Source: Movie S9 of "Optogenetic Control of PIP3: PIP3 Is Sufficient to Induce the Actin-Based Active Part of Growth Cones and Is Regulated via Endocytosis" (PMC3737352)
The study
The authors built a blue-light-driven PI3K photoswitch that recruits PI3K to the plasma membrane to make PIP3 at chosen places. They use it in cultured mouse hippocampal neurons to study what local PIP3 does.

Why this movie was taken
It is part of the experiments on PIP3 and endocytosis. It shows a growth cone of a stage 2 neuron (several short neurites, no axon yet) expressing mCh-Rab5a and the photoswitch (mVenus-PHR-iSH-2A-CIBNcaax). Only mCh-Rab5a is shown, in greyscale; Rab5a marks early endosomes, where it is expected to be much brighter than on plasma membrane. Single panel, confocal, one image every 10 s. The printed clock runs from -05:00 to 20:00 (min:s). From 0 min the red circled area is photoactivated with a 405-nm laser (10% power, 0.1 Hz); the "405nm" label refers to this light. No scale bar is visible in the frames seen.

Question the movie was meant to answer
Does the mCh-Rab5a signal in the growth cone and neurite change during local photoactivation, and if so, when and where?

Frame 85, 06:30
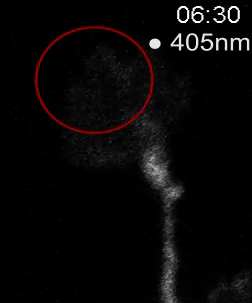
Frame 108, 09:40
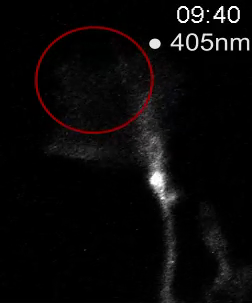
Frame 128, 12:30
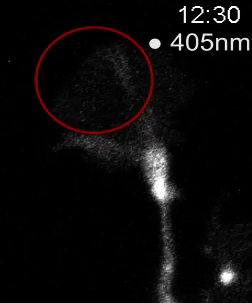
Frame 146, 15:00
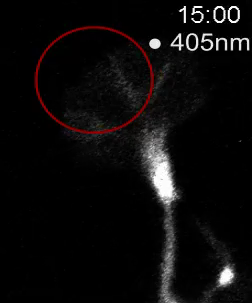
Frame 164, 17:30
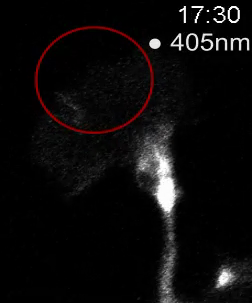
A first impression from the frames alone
Rab5a builds up late and behind the light, while the lit lamella gains no clear endosomal spots. Seen: wrist mCh-Rab5a starts to climb about 06:00, becomes a compact focus by 07:30 to 09:40 and exceeds four times its pre-light level by 20:00. The circled lamella stays dim and free of clear spots. Known: blue-light PHR-CIBN binding takes seconds, so a delay of minutes implies intermediate steps if light is the cause. Inference: vesicles too small to resolve may form in the lamella, move rearward and fuse or recruit Rab5a only at the wrist, so the sites of PIP3 production and of early endosome maturation would be separate. Wrist thickening and supply from the cell body are live alternatives. The delay and the offset are the unusual features.

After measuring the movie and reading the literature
Endosome label builds up behind the light
In the one growth cone filmed, lighting one side to make PIP3 was followed minutes later by a build-up of the endosome label Rab5a in the neck behind the light, as the authors reported; a plain volume dye makes a similar bulge in one Rac1-activated growth cone, so whether the build-up is endosomes, cytoplasm or both is unsettled.

What is missing comes first. There is one Rab5a movie, with one lit growth cone, no volume marker, no unlit or switch-dead Rab5a control and no cargo pulse. The cause therefore cannot be decided here.

The observation holds. Wrist Rab5a was steady for five minutes (CV 7%), stepped up about 30% soon after light, stayed flat to about 6 min and then climbed steadily to 4.8-4.9x at 20 min, a lower bound because the display clips from about 8 min. The lit lamella rose 1.3x in mean brightness. It shows rearward ruffle-like bands. My spot detector gave similar counts in a movie with visible vesicles, so absence of lamellar endosomes is unproven.

Is the wrist merely swelling? Evidence runs both ways. For swelling: the shaft dims at constant width while the wrist fills, and free mCherry, a volume marker, makes a bulge behind the lit spot in 1 of 1 Rac1-activated growth cone, 2.4x by 9 min, while 2 of 2 unlit tips dim. Against: between light-on and 9-10 min the Rab5a wrist brightened 2.5-fold without lateral widening (FWHM 15.2 to 12.9 px), whereas the mCherry bulge doubled in width (5.8 to 11.4 px). Some of the mCherry gain was tip material moving back, since the whole segment rose only 1.43x. A fixed-threshold width I used at first overstated widening and is withdrawn. Thickening in z is unmeasured. I put cytoplasmic filling at about 0.45 and endosome gathering at about 0.4 as main contributor. One of one unlit process also condensed to a bright focus at nearly constant integral, so a bright spot alone is not a sign of PIP3.

Other labels: base build-up appears in 3 of 5 movies opened (S4, S5, S8), not in S6; S7 is not comparable.

The paper reports the finding. The S9 caption names Rab5a accumulation in the C domain and neurites, Fig 8F averages ten neurites, the text gives the roughly 8 min delay and C-over-P offset for AktPH, and Fig 10A draws the route. Switch-deleted controls in Fig 5 cover AktPH and area, not Rab5a. Rearward uptake into the central domain (PMC3337222) and volume rise with actin waves (PMC4805541) are known.

Verdict: seen, the late wrist build-up in one growth cone. Untested, separate sites of PIP3 production and endosome maturation. Co-imaging a volume marker would decide.

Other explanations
1. Rab5a-bearing endosomes gather in the C domain after PIP3-driven endocytosis (the authors). For: brightening without in-plane widening from 6 to 10 min; AktPH C domain 3.66x vs P 2.05x, gap narrowed by dynasore, K+ depletion and genistein; Fig 8F n=10. Against: no carrier tracked, no volume control, inhibitors were tested on AktPH and not on Rab5a. About 0.4 as the main contributor.
2. First reader's stronger form: sites of PIP3 production and of Rab5a recruitment are physically separate. No carriers resolved; moving bands may be ruffles; spot test cannot exclude lamellar endosomes. About 0.1, as a sub-case of 1.
3. Light-independent fluctuation or retraction. For: 1 of 1 unlit process condenses at about constant integral. Against: stable 5 min baseline, build-up in 3 of 3 lit PI3K-AktPH cones seen. About 0.1.
4. Focus, photodamage or display artefact. Background near 0, shaft and wrist move oppositely. Fig 5B,C switch-deleted controls show no significant AktPH or area change with light, but not for Rab5a. About 0.05.

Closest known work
PMC3737352 (source, opened) is nearest: same movie, same C-domain accumulation, same reading. Left as new: only the measurements here (no lateral widening at onset, shaft loss, S8 comparison).
PMC3337222 (opened, passages): peripheral endocytic tubules move rearward and fuse near the central domain in 1-2 min; 0.5-1.25 um lumen-bearing central vacuoles. Dye labels, no optogenetics, no Rab5a series.
PMC4805541 (opened, passages): volume marker rises in and behind actin waves; PA-Rac1 widens neurites; cargo divided by a volume marker. Shaft waves, no PI3K switch.
PMC4179697 (opened, passages): Rab5 recruitment overlaps PIP3 in non-neuronal cells.
PMC8355319, PMC2724476: search abstracts only.

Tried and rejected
My own first claim of a three-fold wider wrist: fixed-threshold width is confounded by brightness and is withdrawn in favour of FWHM. Spot detection as proof of an empty lamella: fails to separate S9 from S5. Kymograph: bands but no vesicle tracks. Hole finder failed on frames 164 and 182. Pre-light SD of 18% came from black frame 1. 99th percentile clipped after about 9 min. Cross-movie Rab5a/mCherry ratio rejected: different cells, switches and clipped displays. S8 after 10 min has LY294002 and is not used.

